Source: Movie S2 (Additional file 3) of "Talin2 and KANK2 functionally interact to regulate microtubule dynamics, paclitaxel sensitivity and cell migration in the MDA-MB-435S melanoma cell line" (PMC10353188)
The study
The authors work with the human melanoma cell line MDA-MB-435S, which adheres mainly through integrin αVβ5. They lower the levels of integrin subunits, talins or KANK proteins and test what these do in focal adhesions, microtubule behaviour, paclitaxel sensitivity and cell migration.

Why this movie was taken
It is used to measure microtubule growth velocity in 3αV-EB3 cells, a clone derived from MDA-MB-435S with stably decreased integrin αV; a separate movie shows the 435S-EB3 comparison cells. The cells stably express EB3 fused to Dendra2 (shown in green), a protein that binds the growing tips of microtubules. No drug or siRNA is mentioned for this movie. Single panel, live confocal imaging (63× oil objective, 3.5× zoom), 48 h after seeding on uncoated glass. According to the methods, images were taken every 13 s for 5 min per cell; no clock is printed. The file repeats frames (about 22 distinct). Scale bar 10 µm.

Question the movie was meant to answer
How do EB3-labelled microtubule ends move in cells with reduced integrin αV, and how fast do they grow?

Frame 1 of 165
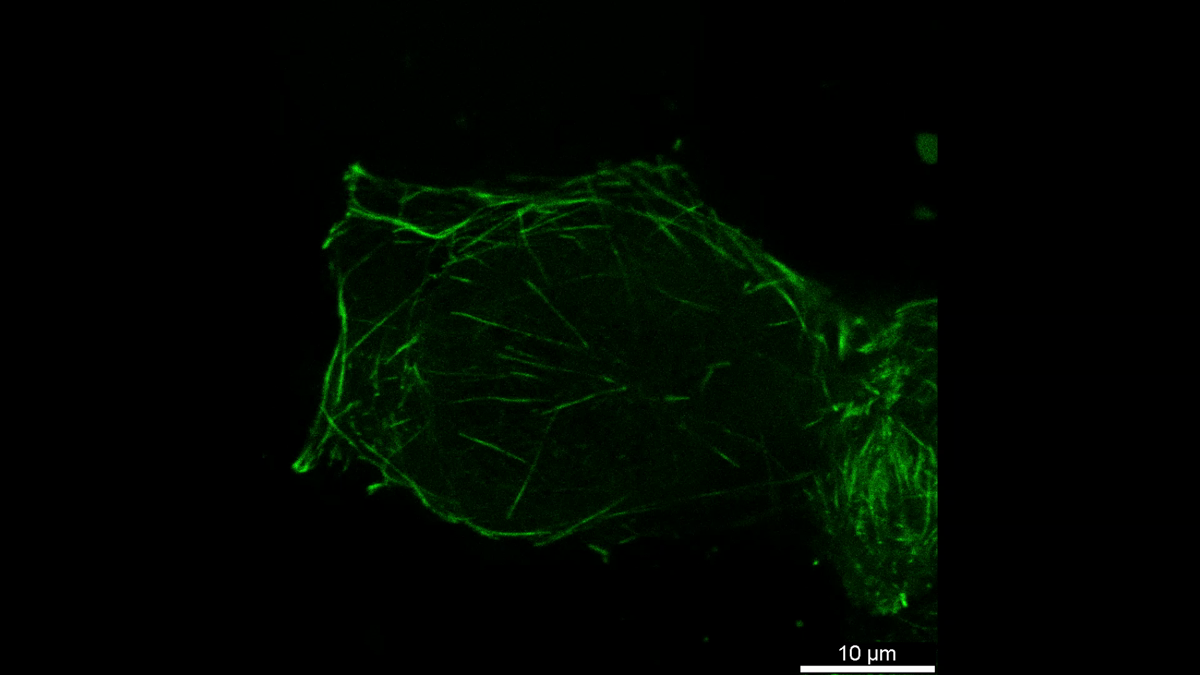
This melanoma cell's microtubules grow by adding GTP-tubulin at their plus ends. EB3 normally binds the newly added tubulin and leaves as its GTP is hydrolysed, so EB3-Dendra2 should mark each growing end as a short comet that vanishes when growth stops. In other adherent cells, talin and KANK link integrin adhesions to cortical complexes that capture and stabilise microtubule ends. Lowering αV, the main adhesion integrin of the parental line, therefore tests whether weaker αVβ5 adhesion changes how ends grow near the membrane.

The cell is spread and carries EB3 on many polymers. Separate streaks fan through its thin interior, while long, curved filaments run along its edges and meet at the pointed corners, suggesting that microtubules bend and bundle on reaching the cortex. Many streaks span several micrometres, longer than a typical comet of one to two, so EB3 probably also coats the lattice, as happens when it is highly expressed; overlapping ends could add to the edge signal. The crowded neighbour looks thicker or more rounded, making its ends hard to separate.

One frame cannot show which ends are growing, in which direction or how fast. The isolated interior streaks should be the clearest to follow.

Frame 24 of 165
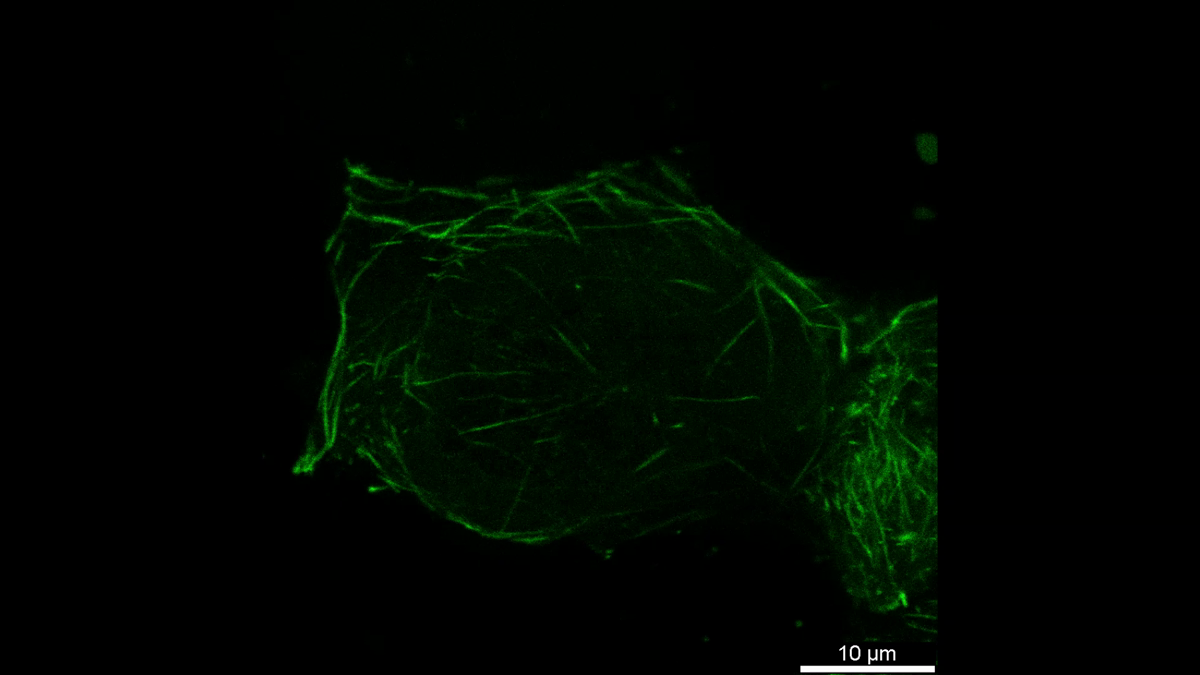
Microtubules are growing outward from a hub near the cell centre, probably the centrosome, because several streaks extend away from one persistent spot. The interval should span three 13 s steps, about 39 s. One isolated end heading away from the neighbour advances 6–7 µm at a nearly steady pace, roughly 10 µm/min, within the usual range for cultured cells. A faint EB3 tail links its bright front back toward the hub, supporting the suggested lattice coating.

Growth is not uniform. One neighbouring end appears to run faster, then nearly stalls near the peripheral zone, while another growing toward the neighbouring cell also slows. An end that reaches the lower margin dims afterwards, as expected if it paused and lost its GTP cap, although leaving the focal plane would look similar. Near the upper corner, another end advances obliquely, meets the side margin and joins its filaments, supporting the idea that arriving microtubules bend and bundle there. Without the parental cells, none of this can be attributed to reduced αV.

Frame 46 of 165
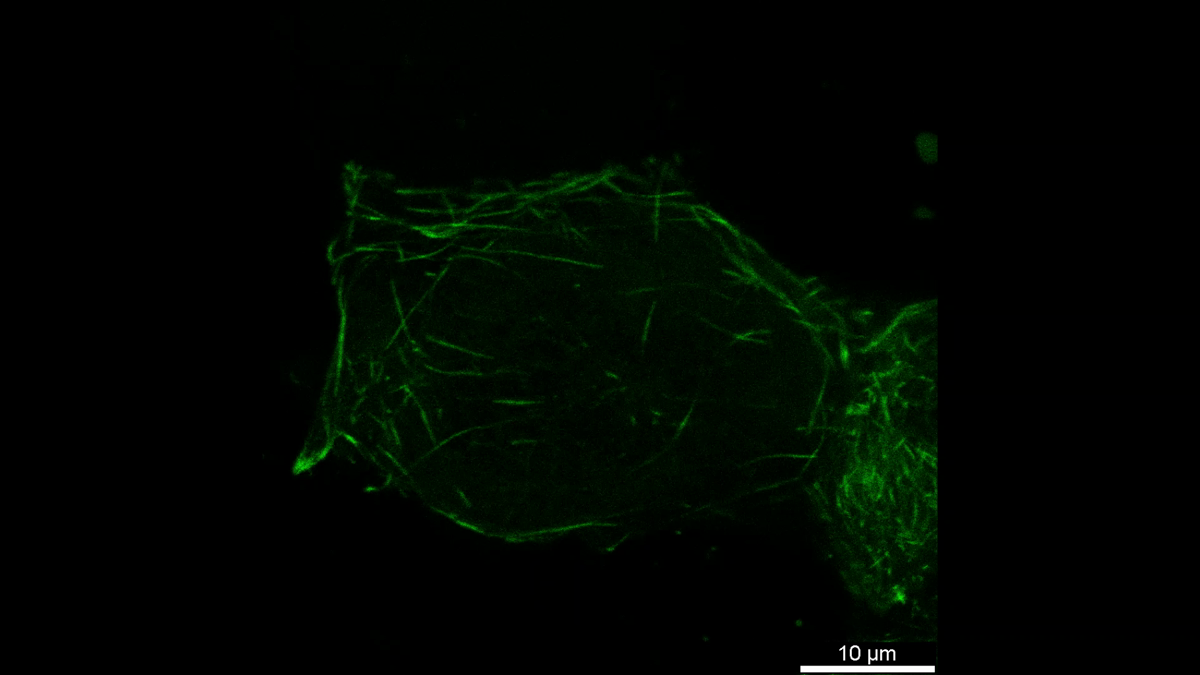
Microtubules are also growing inward from the periphery, which qualifies my outward-only picture. One emerges from the filament bundle near the upper corner and its tip advances about 9 µm in 39 s, a fairly steady 13–14 µm/min. Its EB3-coated rear stays in place while it lengthens, so this is polymerisation rather than sliding. Another end enters from the upper margin at a similar speed. These may be polymers that turned back at the cortex, or ones nucleated away from the centrosome; reduced αV-dependent capture could favour turning back, but that is a guess here.

Toward the side margin, what briefly looks like one kinked filament becomes a cross, so two ends probably met and grew past each other without stopping. The hub-derived end followed earlier dips to about 5 µm/min for one interval on nearing the peripheral zone, then recovers to about 9 µm/min while curving, and its faint front reaches the peripheral filaments. The slowing is therefore temporary: crowding or cortical resistance may have deflected this end, but a passing change in its own growth state would look the same.

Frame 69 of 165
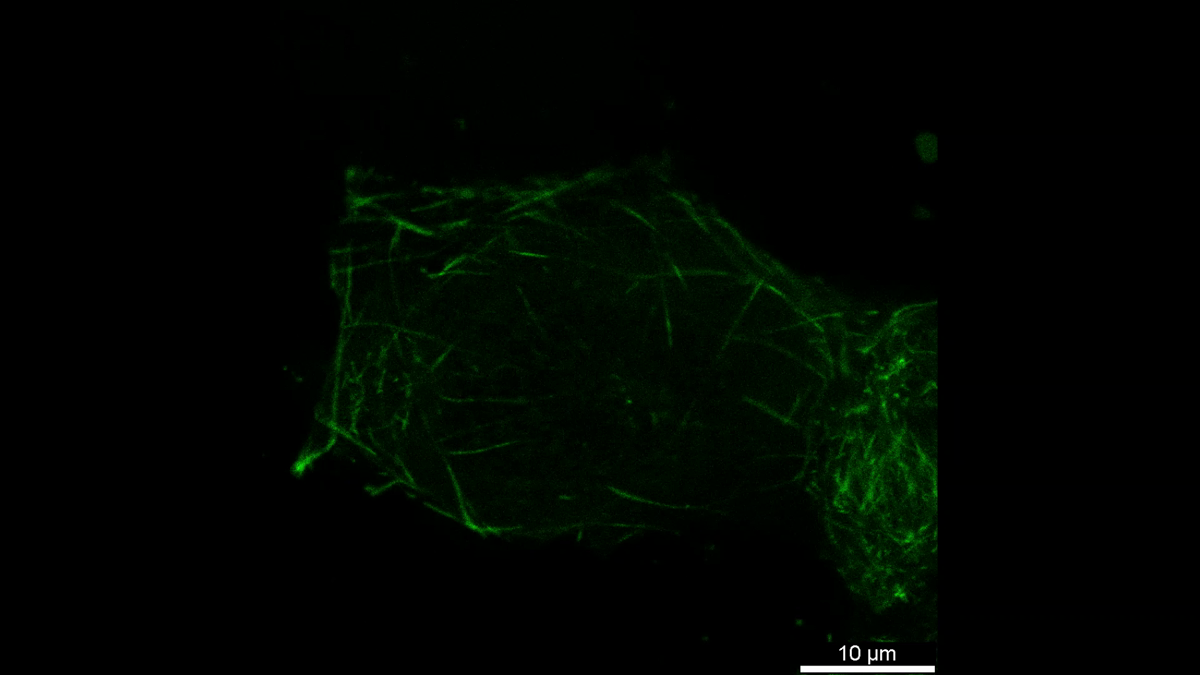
Individual microtubules now complete runs to the cortex, and their fates differ. The end that left the upper bundle keeps growing through the open interior for about another 9 µm in 39 s (14 µm/min), crosses a descending microtubule and nears the opposite margin; it has covered some 18 µm in 78 s without a sustained stall. Another end crosses the crowded zone near the side margin at roughly 10 µm/min, easing only slightly before meeting the edge filaments. A neighbour heading the same way falls from about 9 to 2 µm/min, and the earlier curved one, having reached the peripheral filaments, loses EB3 from its last 2–3 µm. Crowding is therefore not a uniform brake; local obstacles or each end's own growth state probably matter.

At the lower margin, another end arrives, after which its filament forms a sharp bend continuous with the edge. This supports bending at the cortex, although two overlapping microtubules could look similar. Meanwhile, the end that entered from the upper margin keeps growing inward, adding about 8 µm in 39 s (12 µm/min).

Edge filaments also fade, especially near the upper corner, but accompanying blur suggests a focus shift, so EB3 loss or depolymerisation cannot be inferred there.

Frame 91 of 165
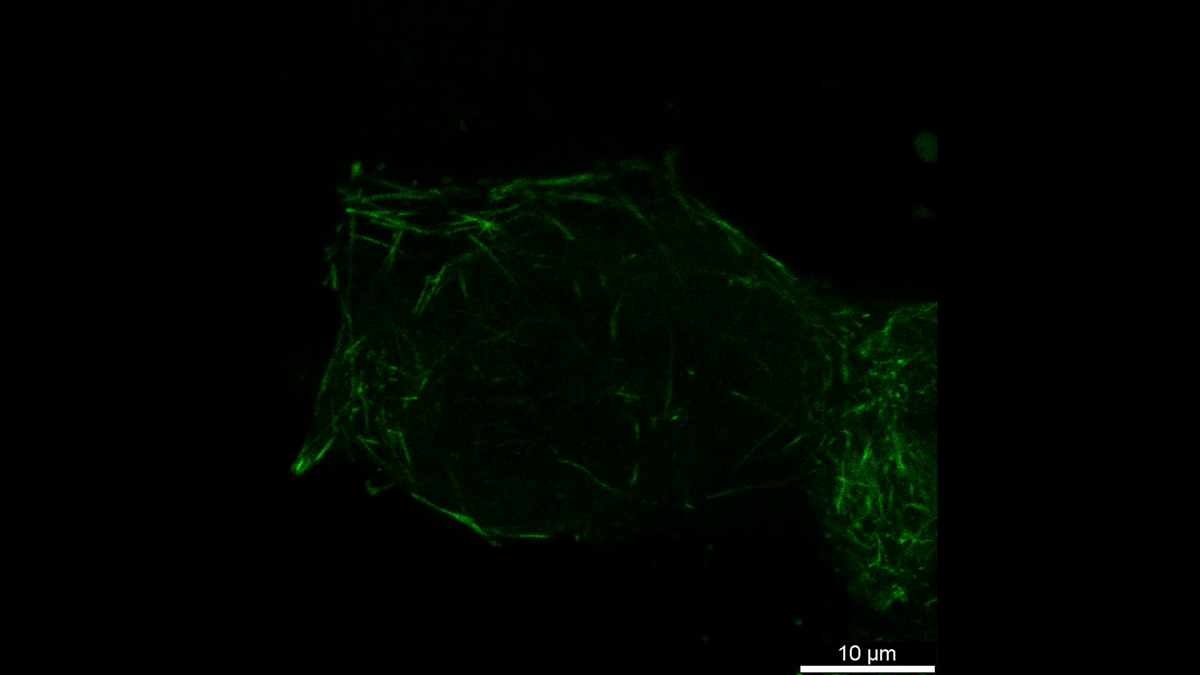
Inward-growing microtubules are now losing speed and stalling in the open interior, so open space does not guarantee steady elongation. The end that entered from the upper margin advances at about 13, then 10 µm/min, then stops and dims near the central spots. Another, growing inward from beside the neighbouring cell, does much the same, and a third, running in from near the lower margin, falls from about 10 to 4 µm/min. Probably each end loses its GTP cap and so its EB3, though moving out of focus could also dim it. Meanwhile, a new end leaves the contact zone at about 12 µm/min.

Stalling is not always final: below the upper filament bundle, a paused tip gives way to two parallel streaks extending roughly 2 µm in 13 s, suggesting resumed or new growth. Nearby, an end grows toward the bundle and slows from above 10 to about 5 µm/min. Its EB3 rear moves too, as expected when EB3 leaves maturing tubulin.

EB3 streaks across the oval region beside the hub thin out by about a fifth relative to the rest of the cell, so fewer ends grow there or the focus has risen above the microtubules on the glass. Upper-edge filaments sharpen again, favouring a focus shift over earlier depolymerisation.

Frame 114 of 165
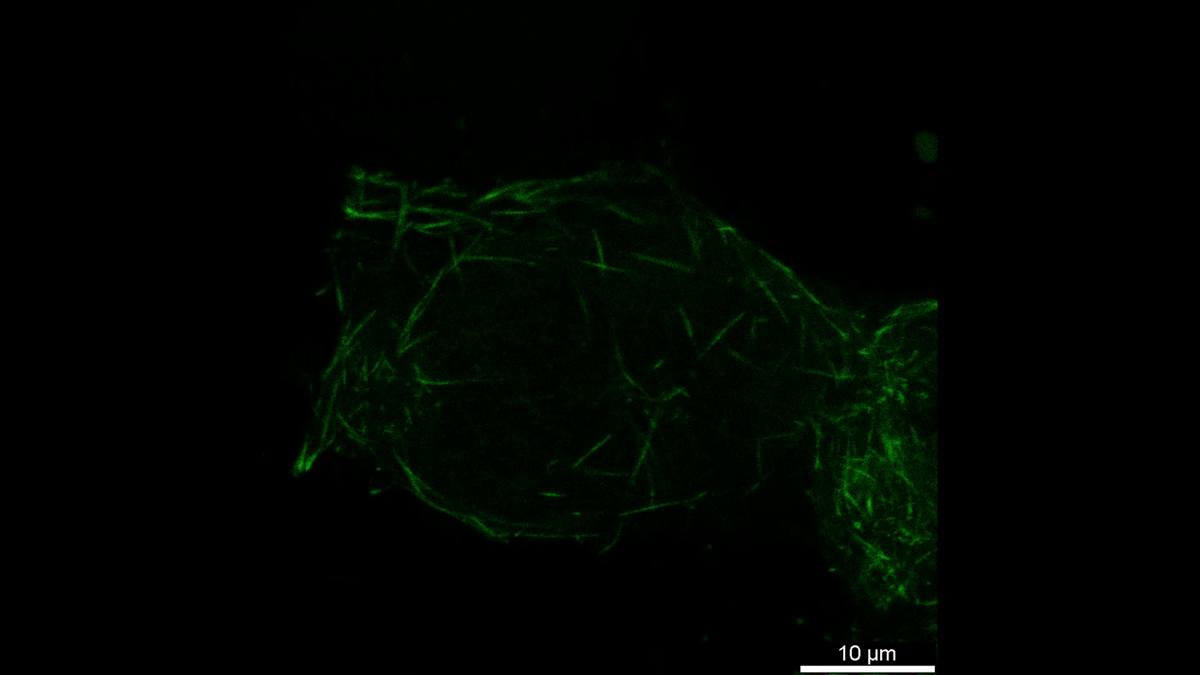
Microtubules are again elongating through the open interior, then slowing where they meet other polymers or the periphery. The paired filaments below the upper bundle show this clearly: their shared leading end advances at roughly 9, then 5, then about 2 µm/min as it reaches the crowded zone near the side margin. This confirms resumed or new growth there, followed by another stall. An end descending from the hub likewise grows at about 9 µm/min, then slows to 2–4 on reaching the lower-margin filament.

The cortex does not always halt growth. An end coming from the neighbour contact runs along the lower margin, covering 6–7 µm in 39 s while its EB3-bearing rear fades, so a tip can probably keep polymerising when it meets the edge at a shallow angle.

Two interior microtubules also lengthen toward the side margin from nearly fixed rears, at about 9 and 13 µm/min at first and more slowly as they near it. Each appears between two images as a streak only 2–3 µm long, no more than one 13 s interval of growth at these speeds. They could therefore have been nucleated or rescued in the interior just then, although entry into focus remains possible.

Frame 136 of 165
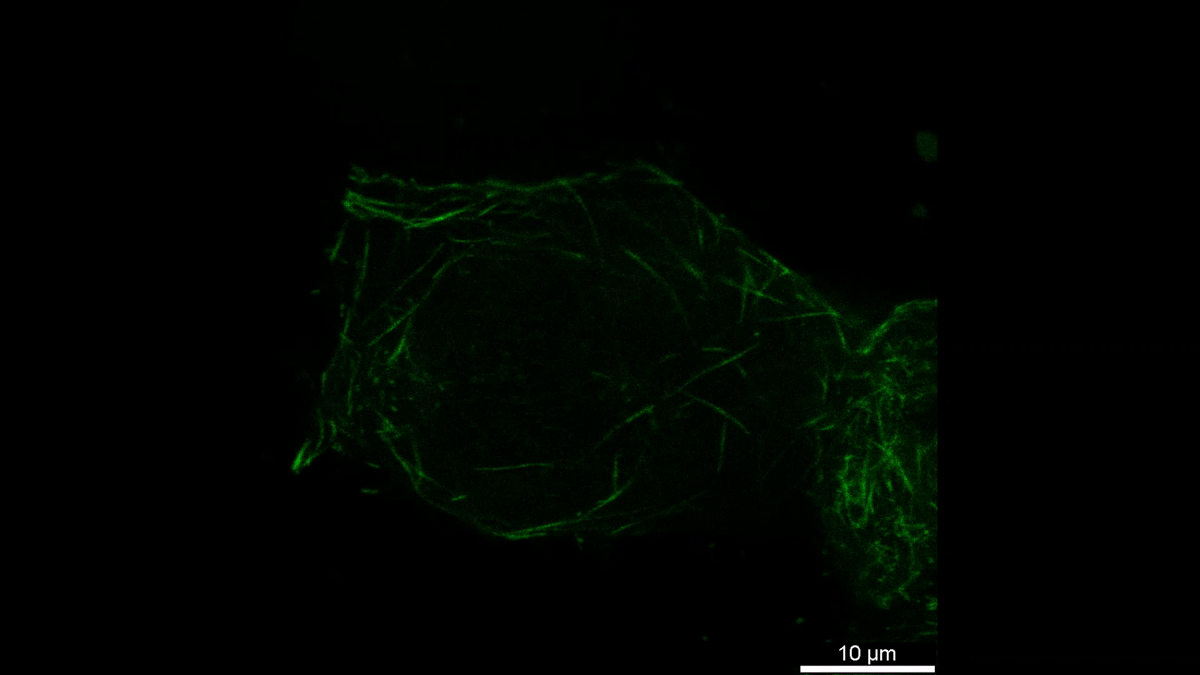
Microtubule tips keep polymerising at 8–13 µm/min in several directions, so this cell sustains fast growth late in the recording. One end leaves the side margin and crosses obliquely toward the upper bundle at about 12 µm/min for two intervals, then 8 as it nears those filaments. Its EB3-bearing rear advances too, as expected when EB3 leaves ageing lattice. From the hub, one end speeds up from about 9 to nearly 12 µm/min, while its neighbour slows from about 9 to 5 with no visible filament in its way, favouring differences in each tip's own growth state over crowding alone.

Two ends that descended from the hub region meet the lower margin differently. The one that had slowed beside the margin filament resumes at about 8 µm/min, crosses that filament toward the cell edge, then loses its EB3, so its slowing was temporary but its growth probably ended at the edge. A second, just behind it, advances at only 4–6 µm/min and curves into the margin filaments, so the cortex or the filaments there probably redirect it.

At the upper corner, crossing filaments give way to more parallel ones, which could reflect bundling or simply turnover. The long bent filament nearby holds its position, perhaps skirting the nucleus, while its far arm loses EB3.

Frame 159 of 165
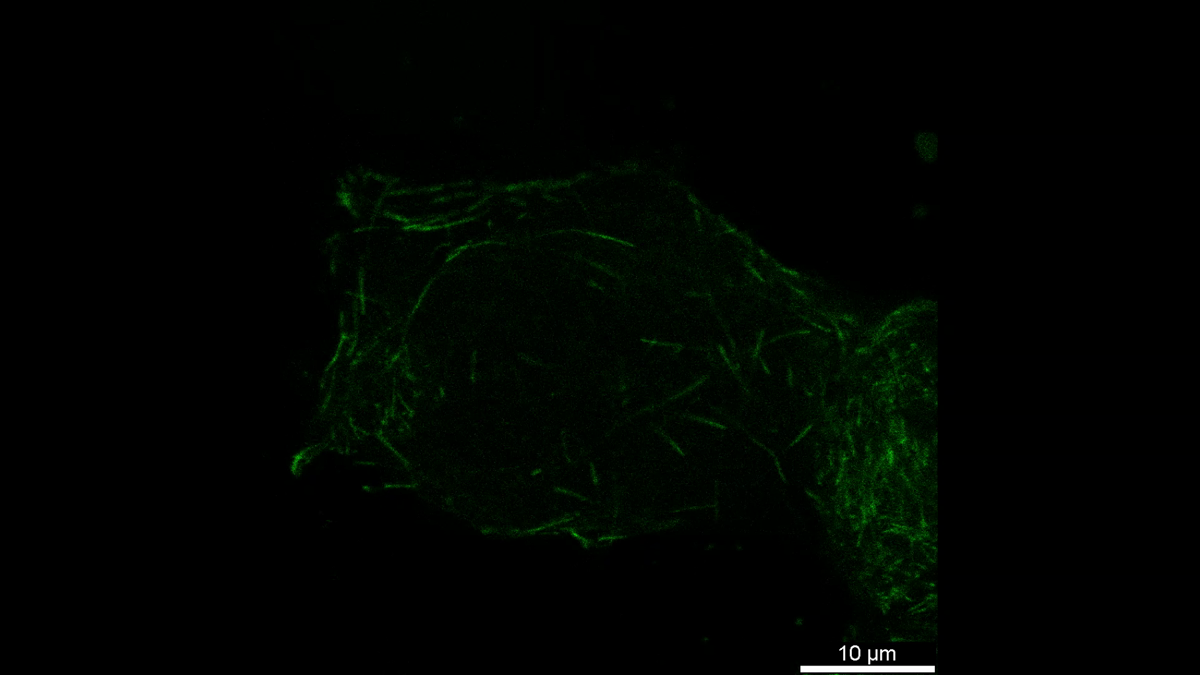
Microtubules from the hub are finishing their runs toward the neighbouring cell, and both tracked ends decelerate on the way. The end that had slowed resumes at about 11 µm/min, then drops to about 5 and curves along the contact region at 5–7. The faster one falls from about 11 to 4 and then 2 µm/min. Slowing and bending near the contact suggests cortical resistance there, although the earlier recovery still points to changes in the tip's own growth state. Behind them, newly visible ends follow at roughly 4–6 µm/min, so the hub region keeps supplying growth.

Elsewhere, an end follows the curved upper border of the open interior, advancing at about 12, 10, then 8 µm/min. This path supports the idea that microtubules skirt the nucleus. Another end reaches the lower margin and then loses its EB3 signal, consistent with a pause or catastrophe. Many streaks look shorter, but overall dimming, probably bleaching or defocus, prevents reading this as less EB3 on the lattice.

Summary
Microtubules in this αV-reduced melanoma cell grow by adding tubulin at their plus ends, and EB3-Dendra2 reports both the ends and probably some older lattice. Taking 13 s per distinct image, ends first grew outward from a central, probably centrosomal, hub at about 10 µm/min (0–39 s). By 78 s others were growing inward from the periphery at about 13 µm/min; one of these covered some 18 µm and nearly crossed the cell by 117 s. Between about 80 and 195 s, some ends reached the cortex and bent, some stalled in crowded zones or in the open interior, one paused site resumed growth, and one tip kept polymerising along the lower margin. Late ends still reached 8–13 µm/min (to about 234 s), and several then slowed near the neighbouring cell (by about 273 s). Crowding and cortical contact probably slow many tips, but stalls without visible obstacles, and brief slowings that recovered, suggest that each tip's own state also matters. EB3 signal fell steadily, by about half in this cell and by over 40% in its neighbour, as bleaching would do; a brief focus shift near 100 s added to it.

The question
This movie answers the question partly. EB3-labelled ends move as processive runs, mostly at 8–15 µm/min, in outward, inward and oblique directions, interrupted by slowing to about 2–6 µm/min, stalls and curving along the cortex. The intervals ending at frames 24, 46 and 69 show steady runs best. Those ending at 91, 114 and 159 show slowing. My values come from a few hand-followed ends in one cell, favour clear streaks, and include 13 s steps that could hide brief pauses; they are not a population mean. Whether reduced αV changes velocity cannot be judged from single cells. If the companion movies used the same interval, ends in the 435S-EB3 cell advance only about 2–3 µm/min, which would fit faster growth after αV loss, but ends in a control-siRNA 435S-EB3 cell advance about as fast as here. Many cells per condition are needed. In another melanoma line, lowering integrin α5, talin2 or KANK2 sped up microtubule growth [PMC13081611].

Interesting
1. EB3 marks streaks several micrometres long throughout. Similar streaks in the 435S-EB3 and control-siRNA cells argue against αV loss as the cause. Overexpression is likely, since EB3 binds older GDP lattice more strongly than EB1 or EB2 do [PMC6398475], but slow maturation of the cap could contribute. Compare cells across EB3-Dendra2 levels, or image endogenously tagged EB3 with labelled tubulin.

2. Microtubules grow inward from the edge as well as outward, and some first appear as short streaks in the interior. They may turn back after failing to be captured, start at non-centrosomal sites, or be rescued. Inward growth is clear, its origin is not. The 435S-EB3 cell is mainly radial, whereas the control-siRNA cell has ends running several ways, so αV loss need not be responsible. Image tubulin, EB3 and a centrosome marker faster, follow regrowth after nocodazole washout, and count turning ends with αV restored.

3. EB3-rich filaments remain gathered at the two pointed corners while interior ends turn over. The corners could retain residual adhesions that hold microtubules, or merely funnel them geometrically. Persistence is fairly certain, an adhesion role is a guess. Co-image talin or KANK with EB3, and repeat on micropatterns with defined corners.

